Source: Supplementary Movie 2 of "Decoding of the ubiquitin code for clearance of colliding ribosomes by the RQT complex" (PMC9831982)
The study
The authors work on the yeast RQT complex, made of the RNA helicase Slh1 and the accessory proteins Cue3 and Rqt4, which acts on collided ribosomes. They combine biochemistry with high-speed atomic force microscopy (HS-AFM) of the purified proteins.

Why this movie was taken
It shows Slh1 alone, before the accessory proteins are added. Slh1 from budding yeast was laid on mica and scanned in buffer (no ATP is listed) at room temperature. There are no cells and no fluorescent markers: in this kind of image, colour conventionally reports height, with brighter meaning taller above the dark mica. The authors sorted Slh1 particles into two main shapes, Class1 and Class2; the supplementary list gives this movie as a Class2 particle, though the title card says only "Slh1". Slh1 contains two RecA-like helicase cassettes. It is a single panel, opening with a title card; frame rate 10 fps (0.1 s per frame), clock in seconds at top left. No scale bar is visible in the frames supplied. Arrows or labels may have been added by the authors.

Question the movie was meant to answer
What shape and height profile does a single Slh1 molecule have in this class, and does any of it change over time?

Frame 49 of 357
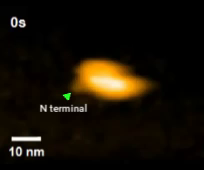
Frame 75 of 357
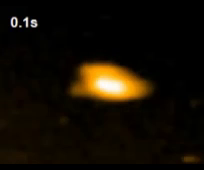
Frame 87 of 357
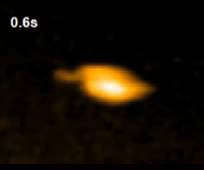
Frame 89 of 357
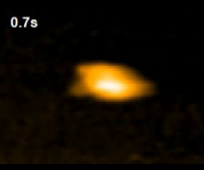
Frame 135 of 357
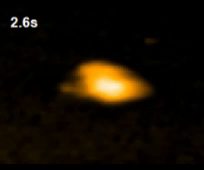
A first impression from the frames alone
Slh1's presumed N-terminal segment repeatedly reaches out and disappears at a stable core without partners, RNA or listed ATP. Seen: a low arm reaches about 9 nm at 0.6 s, is a short wedge at the opposite corner at 0.7 s, crosses the end between 2.9 and 3 s, vanishes between 7.3 and 7.4 s, and is out again at 11.8 s. The core's outline and off-centre peak persist throughout. Inference: a partly folded piece on a flexible tether samples space by thermal motion. This suits a partner-catching or self-restraining region. Known: the N-terminal region of the related helicase Brr2 folds back on its core; a similar role in Slh1 is a guess. Only the authors' arrow at 0 s identifies the segment in this movie.

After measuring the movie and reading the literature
The helicase's floppy N-terminal arm is already reported
A small low arm really does flick in and out at one end of one otherwise steady Slh1 molecule, but the source paper already reports this, calls it the N-terminal region, and images a version lacking that region.

Slh1 is a two-cassette helicase with a small N-terminal extension. The first reader saw a low arm at one end of a Class2 particle that extends, moves between corners and vanishes while the core stays put. In this one molecule the pixels agree. The core centroid varies by under 1 px and the core correlates with its mean at a median of 0.994. Signal beyond the left edge appears in 92 of 118 scans, against 5 on the right, with a median reach of 5.2 nm. A strict filter leaves 18 of 118, 17 or more of them on the left, so the side is firm and the frequency is not. At 7.4 s a 1.7 nm remnant is left.

The motion is undersampled. Arm area has a 0.1 s autocorrelation of 0.18, at the edge of shuffled data, and two scans contain two prongs. Reaches and crosses overstate what was followed.

A low flank is also seen in Class1 Slh1, with Cue3 and in the trimer.

The deletion control came out mixed. Slh1 delta-N has lobes on some side in 35 of 136 scans, more than this movie's 18 of 118. The largest that I viewed are horizontal streaks at upper and right edges. In the lower-right quadrant, where Class1 has lobes in 42 of 109 scans, delta-N has 3 of 136. The delta-N outline is 2.8 times larger and its background noisier. When I simulated a blunter tip to match, the Class1 lobe survived in 28-33 of 109 scans, but Class2 lobes dropped to 7-11 of 118. The control therefore supports the Class1 assignment and is weak for this Class2 movie.

The source paper reports the finding outright. It states that Slh1 is stable apart from a small flexible region, citing this movie, and that deleting residues 3-217 removes it. Fig. 3c labels it in both classes, Fig. 4a shows it beside Cue3, Supplementary Fig. 5 draws it on a tether, and a reviewer asked for the deletion. Supplementary Fig. 4 shows the classified stills without marking the arm.

A tethered domain fits the AlphaFold model. Thermal drive is inferred, and tip contact may contribute. The functional suggestion is untested: the human N-terminal region binds ASCC2 and such regions can auto-inhibit, but neither was measured for Slh1. What is left as new is a quantification of one molecule and a caution about its control.

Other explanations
1. Scan artefact, such as tip parachuting (about 8% for the whole effect). For: a real streak at frame 303; streaks in delta-N; only 8 of 118 scans keep a lobe at the strictest filter. Against: one side only, left here and right in Class1.
2. Another flexible part, such as the C terminus or leftover purification tag (about 5%). For: no label, Slh1 was purified through an FTP tag, delta-N weak for Class2. Against: Class1 deletion comparison, AlphaFold model.
3. Tip-driven rather than thermal motion of the real arm (perhaps 20% contributing; compatible with the best reading). For: little memory between scans, which tip contact could also give. Against: core steady. Untested.
4. Bound contaminant or leftover partner (about 2%). Against: same feature in Class1 and beside Cue3.

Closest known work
Nearest: PMC9831982 (opened), the source paper: same observation, identity and deletion control. Left as new: only the arm's numbers for one molecule and the caution about delta-N.
PMC9938168 (opened, passages): cryo-EM of RQT on ribosomes; describes a helical N-terminal domain of Slh1; no single-molecule motion.
PMC7608686 (opened, passages): human ASCC2 binds ASCC3 residues 1-207 tightly, a partner-binding precedent; differs: human proteins, while this paper places yeast Cue3 contacts on the RecA domains.
PMC10076317 (opened, passages): says N-terminal regions of ASCC3 and SNRNP200/Brr2 can auto-inhibit helicase activity; no Slh1 test.
PMC4381053 (abstract only): removing 120 N-terminal residues of yeast Brr2 does not significantly affect its helicase activity.
PMC9776203 (abstract only): HS-AFM of disordered proteins is established.

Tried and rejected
A first statistics script summed the wrong axis; its values were discarded and redone. A fixed threshold and a peak-scaled 2 nm height filter both found as many excursions in delta-N as in full length. Vertical opening still left delta-N with more on any side than Class2 (35 of 136 against 18 of 118), but separated Class1 from delta-N by quadrant. A first run of that test returned nothing. Two-state kinetics rejected: motion is faster than the scan rate, and the favoured corner depends on the filter. Raw heights and movies of more particles are unavailable.

